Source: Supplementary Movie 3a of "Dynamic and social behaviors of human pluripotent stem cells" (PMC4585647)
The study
The authors use non-invasive time-lapse imaging and semi-automated cell tracking to follow human pluripotent stem cells in culture, measuring features such as movement, divisions, cell area and distance to other cells.

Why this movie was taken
It is the low-density member of a set of three seeding densities (150,000, 15,000 and 1,500 cells/cm2). Human embryonic stem cell colonies were dissociated to single cells and plated at 1,500 cells/cm2 on matrigel in mTeSR1 medium, without feeder cells. The line (H1 or H9) is not stated for this movie. The text says cells were labelled with CDy1, a dye for pluripotent cells, but the frames are greyscale transmitted light, apparently phase contrast, with no visible colour channel. One panel, one field, filmed in a Nikon Biostation incubator at 37 °C, with medium changed every 24 h. The printed clock runs from 0 to 5880 min (98 h); distinct images appear to be about 20 min apart, although the methods state 10 min. No scale bar is visible.

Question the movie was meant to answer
How do single stem cells plated sparsely behave over about four days, in survival, shape, movement, division and relation to other cells?

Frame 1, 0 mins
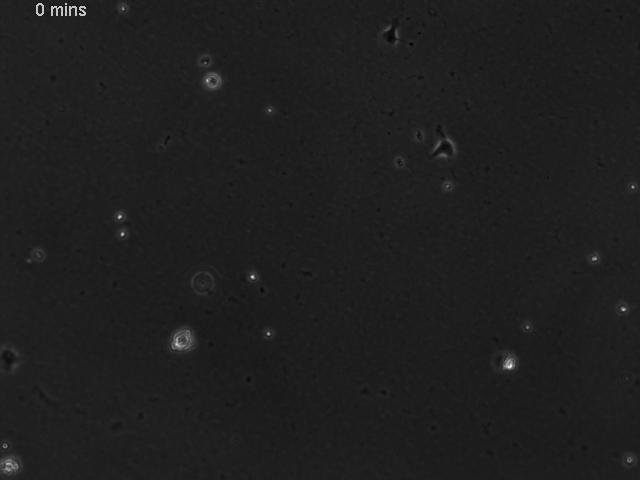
Human pluripotent stem cells are epithelial cells that normally live in tight colonies, joined by E-cadherin and anchored by integrins, largely to laminin when the coating is matrigel. The FGF2 and TGF-β in mTeSR1 help hold them undifferentiated. Earlier work showed that dissociation is dangerous for them: losing cadherin contacts drives Rho/ROCK-dependent actomyosin contraction, blebbing and often apoptosis. Whether a ROCK inhibitor was used here is not stated. Sparse seeding removes most neighbours, so the movie tests whether a single cell can attach, survive, move, divide and find or rebuild a colony on its own.

At clock zero only a few cells have attached. Two neighbouring cells have already flattened onto the matrix, each a thin, phase-dark body drawn into pointed processes, one clearly three-cornered. They must have gripped the matrix and pulled against it, so plating probably preceded the clock by some hours. Several larger bodies remain round and refractile, which fits unattached, contracted or dying cells; one frame cannot separate these. The many much smaller bright specks are probably fragments of cells that did not survive dissociation. No colony exists, and the two spread cells sit several cell widths apart without visible contact.

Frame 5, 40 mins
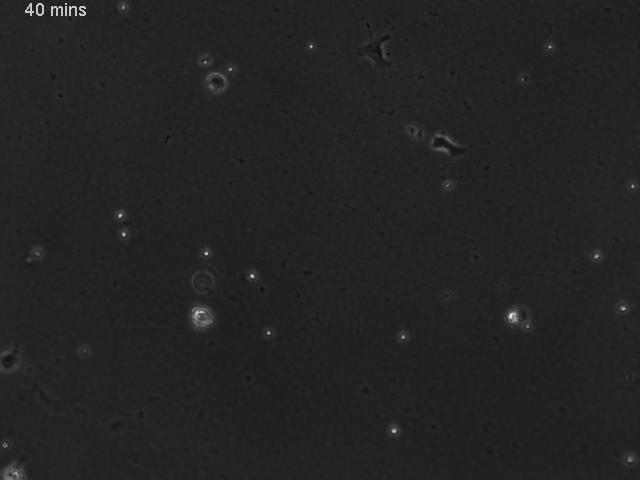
The attached cells are remodelling their adhesions and exploring the matrix, still singly. The upper spread cell shifts about a cell length and opens from a compact body into a star of thin processes, while its neighbour gives up its three-cornered form and elongates toward one side with little net travel. Shape changes within tens of minutes fit Rac- and Arp2/3-driven protrusion plus myosin-driven retraction, with new integrin contacts replacing old ones, though none of these molecules is visible. With no steady direction and no contact between the two, this looks more like probing than migration.

One round cell loses much of its central brightness, leaving a bright rim around a darker middle, probably thinning as it begins to settle. Two refractile bodies move over the first 20 minutes and then stay put. Stationary specks rule out field drift, but crawling and passive drifting remain possible. Newly appearing specks are probably settling debris. No cell divides.

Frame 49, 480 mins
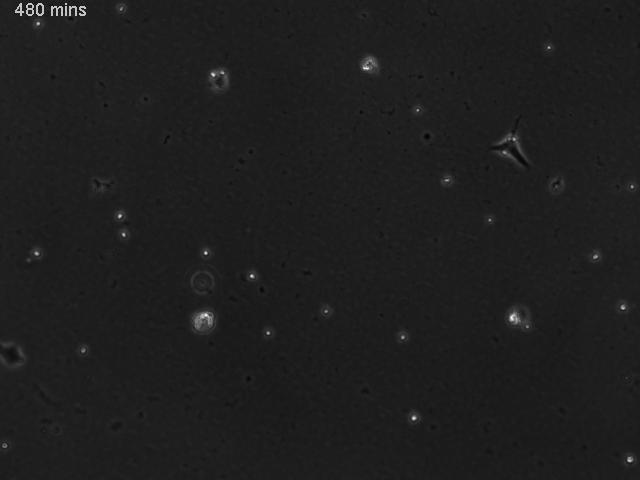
Survival is splitting the cells: two round up while one keeps crawling. The ring-like round cell did settle, flattening into a spindle by 110 min, but by 190 min it had collapsed into a blebbed body that stays granular and refractile. This fits actomyosin contraction leading to death, although no marker confirms it. The upper star-shaped cell was still spread, with a thin process, at 370 min; by 390 to 400 min it had collapsed into a rough two-lobed body, then rounded by 410 min, and it is now bright and granular. Failing adhesion or early apoptosis is likelier than mitosis, because blebbing came with the rounding and no daughters have appeared.

The third cell alternates between spindle and three-armed forms and travels between one and two cell lengths away from its start, mostly in one direction, so its probing now yields real migration. It apparently picks up a nearby speck, which then rides on its processes; engulfment cannot be judged. The cell at the field edge also stays spread, while the large refractile bodies never flatten, so they are probably dead. No division or cell-cell contact is visible.

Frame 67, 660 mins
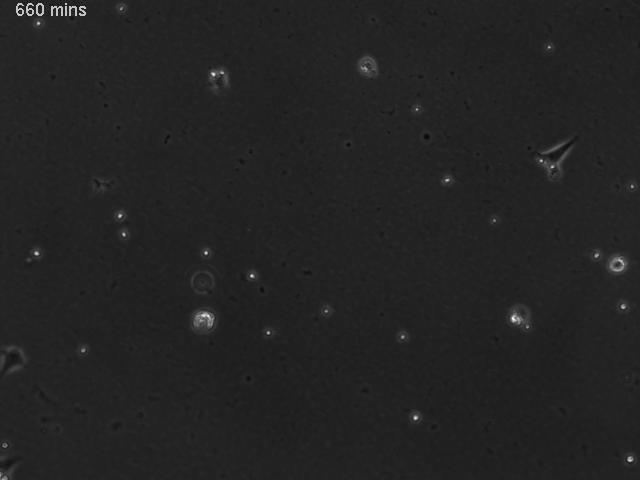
Live cells keep crawling, while one that rounded up earlier looks increasingly like a death. The migrating cell withdraws one arm, bends into a crescent, draws in to a teardrop by 570 min, then spreads again and sends a long process away from its starting side, advancing about a cell length. This cycle fits myosin releasing and shortening old attachments before actin-driven protrusion makes new ones. Its specks travel with it, and by 660 min one arm reaches a small dark body that had been stationary and is now slightly displaced, probably debris being pulled, so this is not evidence of colony formation.

A second cell crawls in from the field edge at about 570 min, pulls in its spread margin, and is smoothly round and bright by 660 min. This could be mitotic rounding or detachment; daughters would decide. The upper cell has now stayed round for about 250 min without dividing and is dimming, so mitosis there is unlikely. Another spread cell enters at the lower corner.

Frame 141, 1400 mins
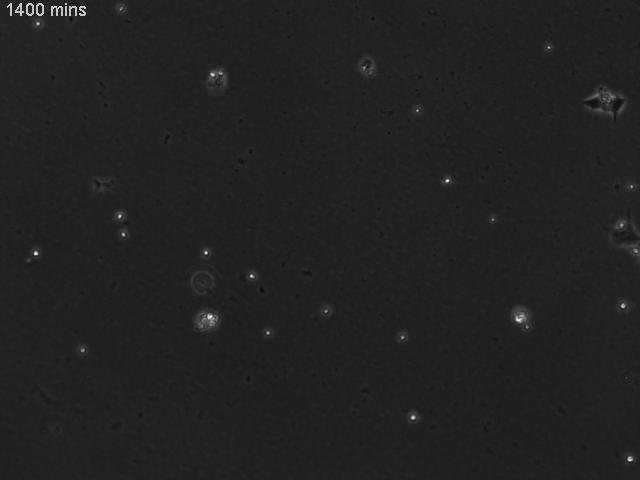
Two of the surviving cells divide, ending the purely single-cell phase. The cell that was round at 660 min briefly relaxes, rounds up again as a smooth bright sphere from about 720 to 740 min, is pinched into two rounded lobes at 750 min, and by 760 min is two angular bodies gripping the matrix on either side of bright specks. The order of sphere, cleavage and re-spreading shows mitosis rather than death. The two stay together as they crawl to the field edge, where from about 1000 min a long, thin process trails behind, probably an adhesion slow to release.

The first migrating cell travels another two cell lengths or so, carrying its specks, then becomes a smooth bright sphere at 1100 min. It is cleaved into two lobes by 1160 min, and by 1180 to 1190 min two dark cells spread from a shared junction where the specks now sit. At 1310 min a clear border runs between the sisters; they swing around one another but never part, perhaps held by cadherin or a lingering midbody bridge.

Both lower-left cells disappear at the field edge by 1150 min, so their fate is unknown. The earlier rounded cells never re-spread, strengthening the case for death.

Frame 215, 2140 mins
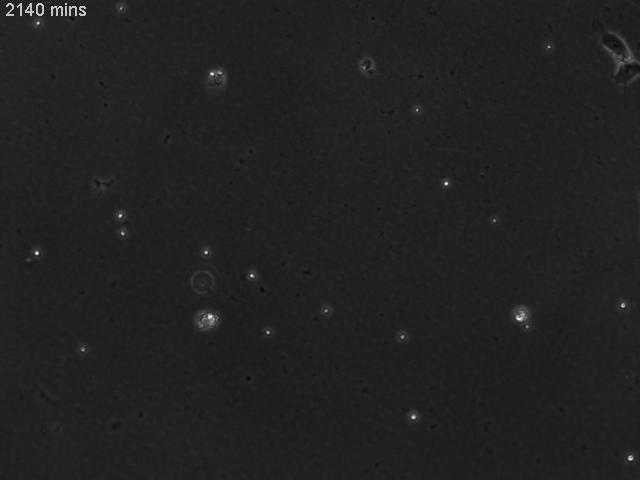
The two sisters travel as an attached pair, the closest thing yet to a colony. Soon after 1400 min they pull in together to a rough, beaded mass, loosen briefly at 1470 min, and contract again from about 1510 to 1540 min before re-spreading by 1600 min as two dark bodies joined at a granular centre. Two cells go in and two come out, so this is joint contraction rather than another division; the beaded surface fits myosin-driven blebbing, from which both recover.

The pair then crawls along the field edge, at times partly out of view, with one partner swinging around the other. By 2140 min two broad bodies, the upper with a nucleolus-like spot, meet at a narrow bright junction about a cell length from the 1400 min position. Staying together while moving, through repeated shape changes, fits sisters held by E-cadherin; the bright junction is largely the debris the mother cell carried.

The other edge cells dip in and out of view until about 1770 min, then leave. The rounded bodies stay fixed for another 12 hours, as dead cells would.

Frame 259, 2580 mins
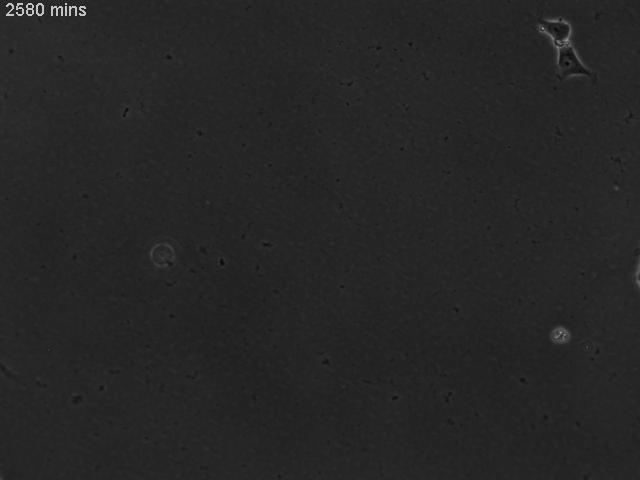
The pair holds together and stays gripped to the matrix while the loosely held bodies around it are swept away. Between 2560 and 2570 min all the rounded bodies and specks vanish at once, as expected from a medium change. Fixed marks show that the field itself also shifted, by about a cell length, which accounts for the pair's apparent jump inward. The loss of both cells that rounded early shows they had little adhesion left, strengthening the case for death. A granular sphere that appears at 2580 min was absent 10 minutes before, so it has drifted in and is probably a displaced dead cell.

Before the wash, the sisters swing from end to end at 2210 min into an angled arrangement by 2360 min, then lie closely apposed. By 2580 min each has its own pointed processes and a nucleolus-like spot, with a narrow bright waist between them where carried debris survives the wash, so that debris is held far more firmly than the bodies on the dish. Cadherin adhesion or a persistent midbody bridge could join the cells. No new division is visible. Other cells appear briefly at the edges.

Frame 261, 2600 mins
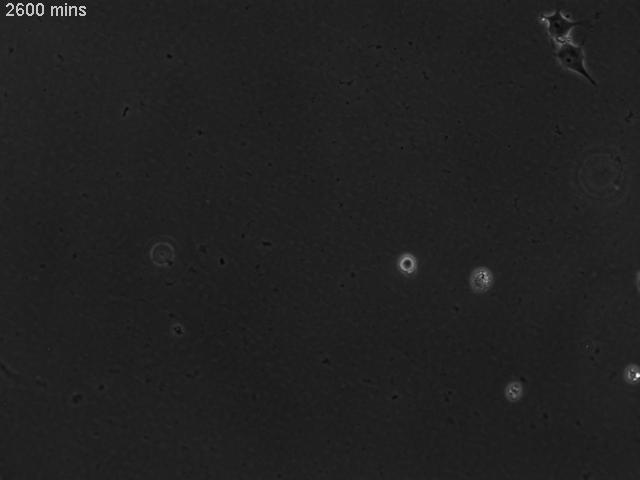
Adhesion now clearly separates the living pair from the loose bodies: the pair remodels around a stable contact while non-adherent cells drift and settle after the medium change. Within 10 minutes both partners narrow and line up end to end, the lower one losing its broad base. By 2600 min they have widened again, the upper into a star of short processes and the lower into a broad body with a long tapering tail. This fits rapid myosin-driven retraction followed by actin-driven spreading; disturbance from the medium change may contribute. Each body contains a small dark spot, probably a nucleolus, and their bright junction persists.

The granular sphere travels more than two cell lengths without any processes while marks on the dish stay fixed, so it is being carried rather than crawling. More round bodies arrive, and a large, faint ringed outline near the field edge is probably another still floating above focus. The granular ones are probably dead cells resuspended by the wash. One newcomer differs: it is smooth, with an even bright rim and dark centre, and could be a viable cell knocked loose; whether it spreads will decide.

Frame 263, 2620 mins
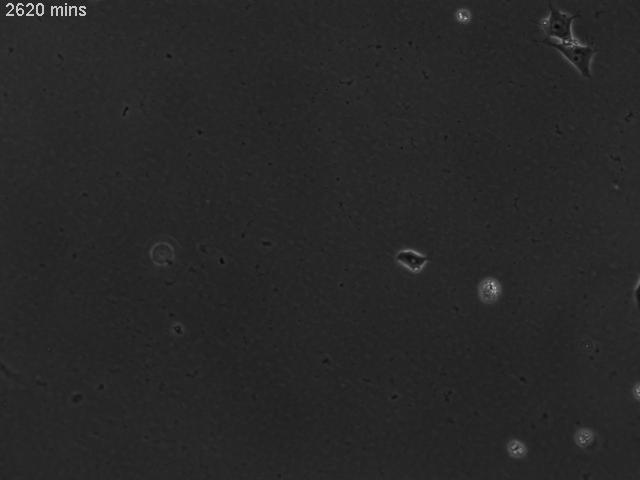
At least one body that arrived with the medium change is alive: within 10 minutes the smooth, ring-like round cell flattens into a dark angular body, and by 2620 min it has elongated into a short polygon with pointed ends, almost exactly where it landed. Spreading this fast on the matrix fits integrin engagement followed by actin-driven protrusion, probably by a viable cell dislodged elsewhere. Daughter re-spreading after mitosis is less likely, since only one cell appears.

The granular spheres behave differently: they drift, some by several diameters, and none flattens. They are probably still dead or dying, though failure to spread over 20 minutes is not proof.

The pair stays joined while the lower partner pulls in its long tail and broadens into a triangle, extending a fine process beneath its neighbour. The re-attached cell remains far from the pair, with no sign yet of moving toward it.

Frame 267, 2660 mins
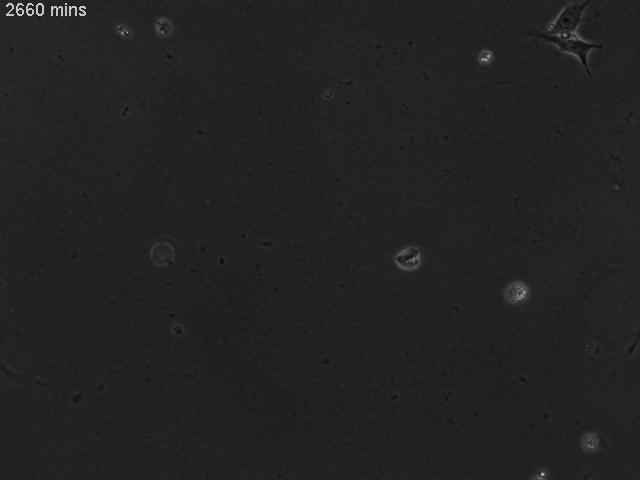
The re-attached cell is failing to hold its spread shape. It loses its pointed ends within 10 minutes, becomes an oval that swings from one tilt to another, then by 2650 min is a compact, ragged body with bright bumps, and at 2660 min remains rounded with a coarse interior. It barely leaves its spot, so some adhesion persists while its cortex contracts. This fits myosin-driven contraction with ruffling or blebbing; it could be unstable re-spreading or early death, and a smooth mitotic sphere is not seen.

The pair shows what firmer grip allows: the upper partner stretches toward the field edge as the lower sends out three pointed arms, pulling in different directions while their bright junction holds. Such contact under tension fits cadherin adhesion.

The granular spheres still drift without spreading.

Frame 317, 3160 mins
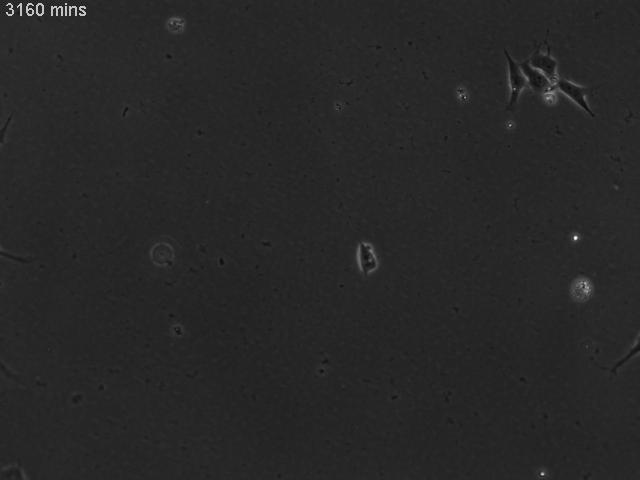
The attached pair becomes a cohesive group of four by dividing twice, the first small colony here. The upper sister rounds into a bright-rimmed sphere at about 2720 to 2740 min while the other stays spread beneath it; at 2750 min the sphere is cleaved into two, and by 2770 min two dark daughters re-spread. The three cells stretch into one strip by 2830 min with a rounded body at its middle, which is two at 2880 min; by 2890 min four dark bodies lie in a chain. The outer two are probably the first daughters and the inner two the second. The sisters thus divided about two hours apart, roughly 26 and 28 hours after their own birth, a plausible though slow cycle for these cells.

The four then slide from chain to fan to side-by-side rows and back to a splayed cluster without separating, as expected if cadherin contacts rearrange while each cell keeps pulling on the matrix. By 3160 min a bright granular body touches the cluster, probably debris.

The re-attached cell recovers from its contraction: it alternates between rounded, briefly blebbed, and angular or spindle shapes and crawls over a cell length, but away from the group, so no attraction is evident. The large granular sphere settles without flattening.

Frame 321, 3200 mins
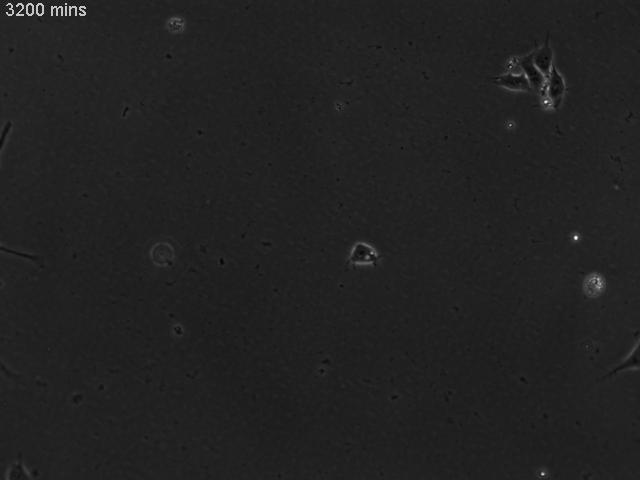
The small colony tightens by reorienting its outer cells around two central partners that hardly move. The outer cell nearest the field edge withdraws its long tail within 10 minutes, becomes blunt, then angular, and by 3190 min lies lengthwise against its neighbours. The opposite cell collapses its upright spindle, sends a long process outward by 3190 min and shortens it again by 3200. Fast release and re-extension at the free margins, with contacts kept inside, fits cadherin adhesion combined with changing integrin grip and myosin tension. Four cells remain, with no division visible.

A granular doublet moves toward the group and reaches it by about 3180–3190 min while nearby specks stay fixed. An unresolved thin process may be pulling it in, but the large granular sphere also shifts late without any processes, so drift is possible.

The isolated re-attached cell swings between tilted ovals, then forms a dome with pointed basal corners. It is active and gripping again, but makes almost no net progress.

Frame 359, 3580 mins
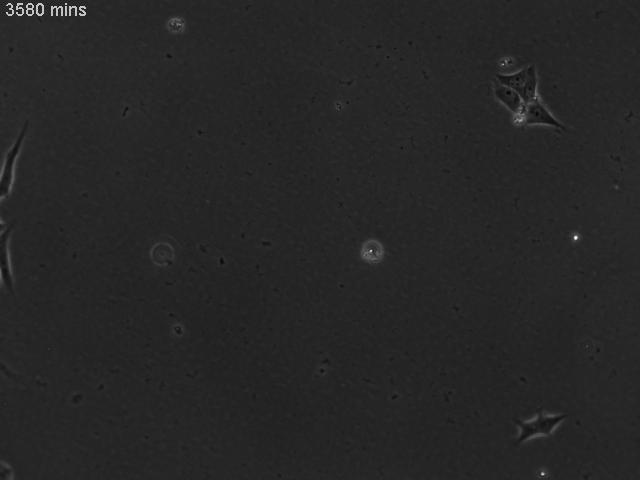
Contact and isolation now have visibly different outcomes: the four-cell colony keeps remodelling while the lone re-attached cell probably dies. That cell goes from a dome to an oval by 3260 min and is still angular at 3300, then contracts at 3310, breaks into a cluster of bright blebs by 3330, and becomes a smooth, motionless sphere with a bright core from 3450. This fits apoptotic actomyosin blebbing followed by swelling as the membrane fails, though no death marker confirms it. It had survived about 12 hours after re-attaching and had blebbed and recovered once before.

The colony's cells trade positions and pull with pointed margins, yet four remain joined as the group shifts about a cell length inward. It carries its debris and, by 3450 min, probably gathers a nearby speck. No division is visible.

Contact is not always kept: two edge cells meet tip to tip at a bright point at 3320–3380 min, then part by about 3410, and one crawls inward alone. They could be passing strangers or sisters breaking a midbody bridge. The granular sphere beside the other cell moves outward and disappears with it, possibly dragged.

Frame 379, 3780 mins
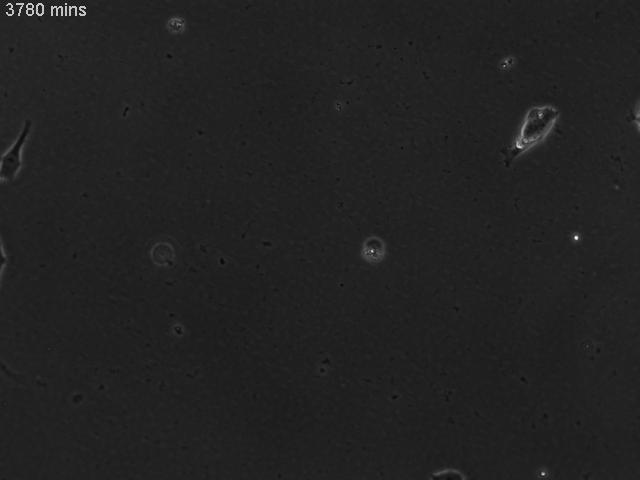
The colony adds a cell, then contracts as one unit and re-grips the matrix. Its cells spread with pointed arms at 3610 min; at 3650 to 3660 min the cell nearest the field edge rounds into a bright-rimmed body, at 3670 two bodies lie in its place, and by 3690 two dark daughters spread at opposite corners. This is probably a division, about 13 to 15 hours after the previous round. The margins then pull in: by 3710 min the group is a compact oval, and at 3720 to 3730 min small dark blebs stud almost its whole edge before pointed corners return. At 3780 it is elongated with a dark foot extending from one end. Blebbing of the whole margin fits strong, shared actomyosin tension tearing membrane from cortex, with integrin-based protrusion following; the recovery argues against collective death. Cell borders are lost during compaction, so further divisions inside could be hidden. One debris cluster travels with the group, while the nearby doublet stays behind, apparently not attached.

The lone lower cell migrates persistently: it narrows, extends a leading process by 3650 min, draws its body forward into a teardrop, and has mostly left the field by 3780, travelling away from the colony. The blebbed cell remains a fixed sphere, supporting death.

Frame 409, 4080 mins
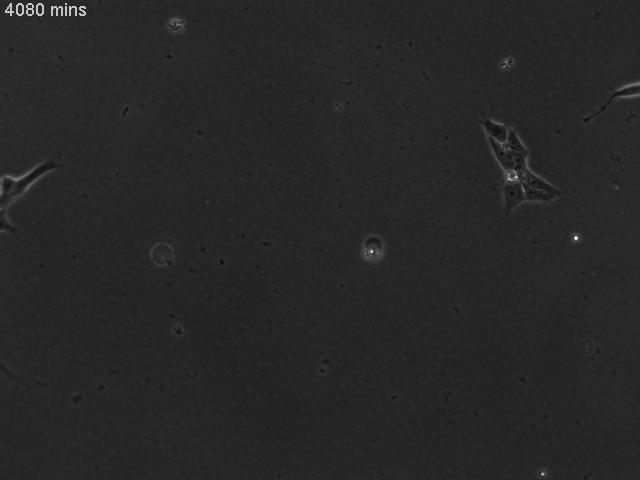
The colony emerges from its contraction larger, with about seven cells where it had four at 3580 min and probably five after the division at 3650 to 3690, so one or two more probably divided while the borders were hidden. It narrows into an upright strip by 3880 min, flattens from 3930, and by 4030 shows several dark polygonal cells with nucleolus-like spots: two at its far end, two above the debris and three below. Rising numbers with no cell seen joining make division the source here, though overlapping cells could distort the count by one.

By 4080 min two cell clusters pull in different directions from a narrow waist, where the debris still sits. Persistent contact under this tension fits cadherin junctions balanced against integrin traction.

A neighbour at the nearest field edge extends a long, thin process toward the colony, withdraws it partly by 4030 and re-extends it without contact; attraction remains unproven. At the opposite edge, a cell reaches inward beside another. The blebbed cell stays inert.

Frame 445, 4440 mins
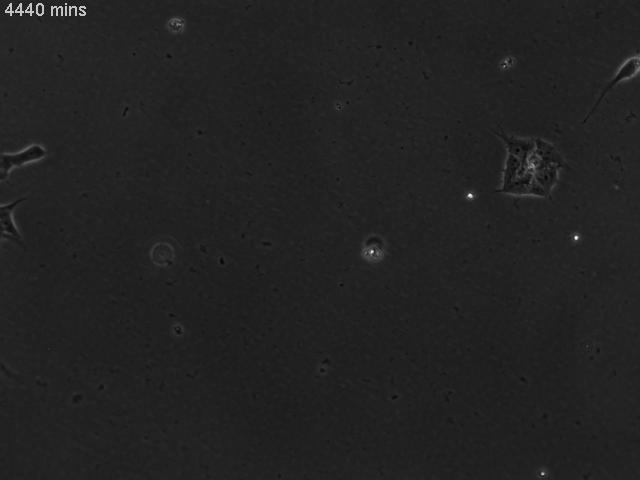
The colony adds another cell and consolidates from a stretched chain into a compact sheet, its cells shifting places without letting go. At 4100 to 4120 min a cell beside the debris shrinks to a bright-rimmed round body; by 4140 a bright cleft stands beside a rounded body, and by 4150 to 4160 a bright-capped cell spreads there. This is probably a division, although the cleavage itself is partly hidden. The group narrows by 4260, then shortens and broadens into a near-square by 4440, with little net travel. Cadherin junctions probably transmit myosin tension across the group while integrins hold its corners. The inward-bowed margins between pointed corners fit contractile actin cables; in other human pluripotent colonies, such bundles ring the edge. I count roughly eight cells.

The neighbour at the nearest edge withdraws its process by 4260, re-extends it toward the colony and brings its body inward by 4440. Approach is now visible, but contact and attraction are not. The opposite edge cells reach inward, then retract to blunter shapes.

A small bright speck crosses many cell lengths without processes, so it is probably drifting debris rather than a recruited cell.

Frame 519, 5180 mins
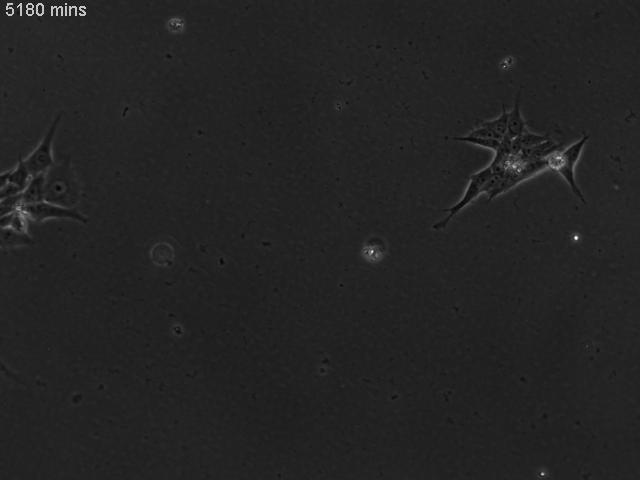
The colony now grows by joining a neighbour as well as by division. The neighbour, at least two spindle cells flanking a granular debris mass, extends inward behind a long process and nearly meets a pointed colony corner by 4810 min. As it approaches, its outer cell rounds into a bright-rimmed sphere beside the debris at 4950 to 4960, is split by 4980, and by 5010 spreads as two arms, so the neighbour probably arrives as three cells. Its process and a re-extended colony corner meet tip to tip at about 4990 min, and the contact broadens into a bridge. At 5060 to 5070 the newcomers' outer end retracts into a ring of blebs, then re-spreads, arguing against death, and by 5180 their bodies lie against the colony. The neighbour does most of the travelling, fitting integrin-based traction followed by new cadherin contacts. Directed attraction is possible, but one encounter cannot exclude chance.

Inside the colony, bright-rimmed round cells appear at 4530 to 4550 and 4880 to 4900 min, each followed by dark re-spreading bodies, so mitosis is likely. The colony opens from a compact sheet into a branched cluster, with overlap preventing a reliable count. At the opposite edge, a second multicellular group spreads inward, including a broad, flat cell; migration and division cannot be separated there.

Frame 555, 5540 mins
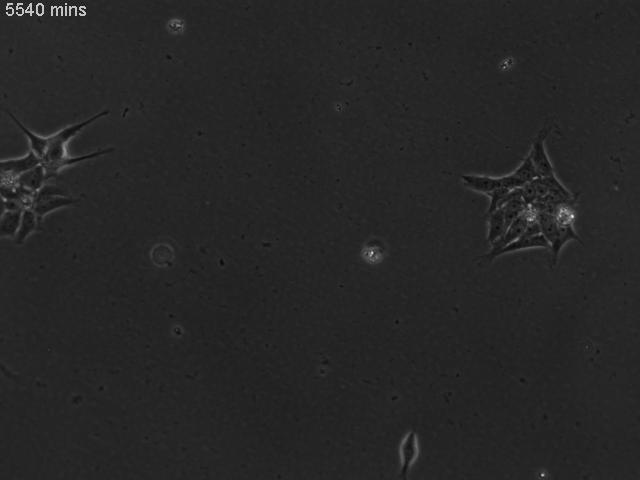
The neighbouring cells are now incorporated into the colony, so the contact made before 5180 min was lasting. A narrow waist still separates the two groups at 5300 min, then broadens, and by 5480 the newcomers lie within one compact, many-cornered sheet. This fits expanding cadherin contacts and shared myosin tension closing the gap, while pointed outer cells keep changing their integrin grip. The whole colony also shifts about a cell length or more. I count at least a dozen cells, though overlap limits this. Bright-outlined oval cells inside it at 5300 to 5420 could be entering mitosis, but I see no furrow.

One newcomer's process reaches a stationary bright speck at about 5260 min, and the cell hauls it back to the debris mass by about 5460, probably by rearward actin flow or process retraction.

In the opposite group, the broad flat cell's region bunches up by 5420, then re-spreads into long arms. A lone cell crawls in from the lower edge from 5360 but stalls, alternating between teardrop and spindle, far from either colony.

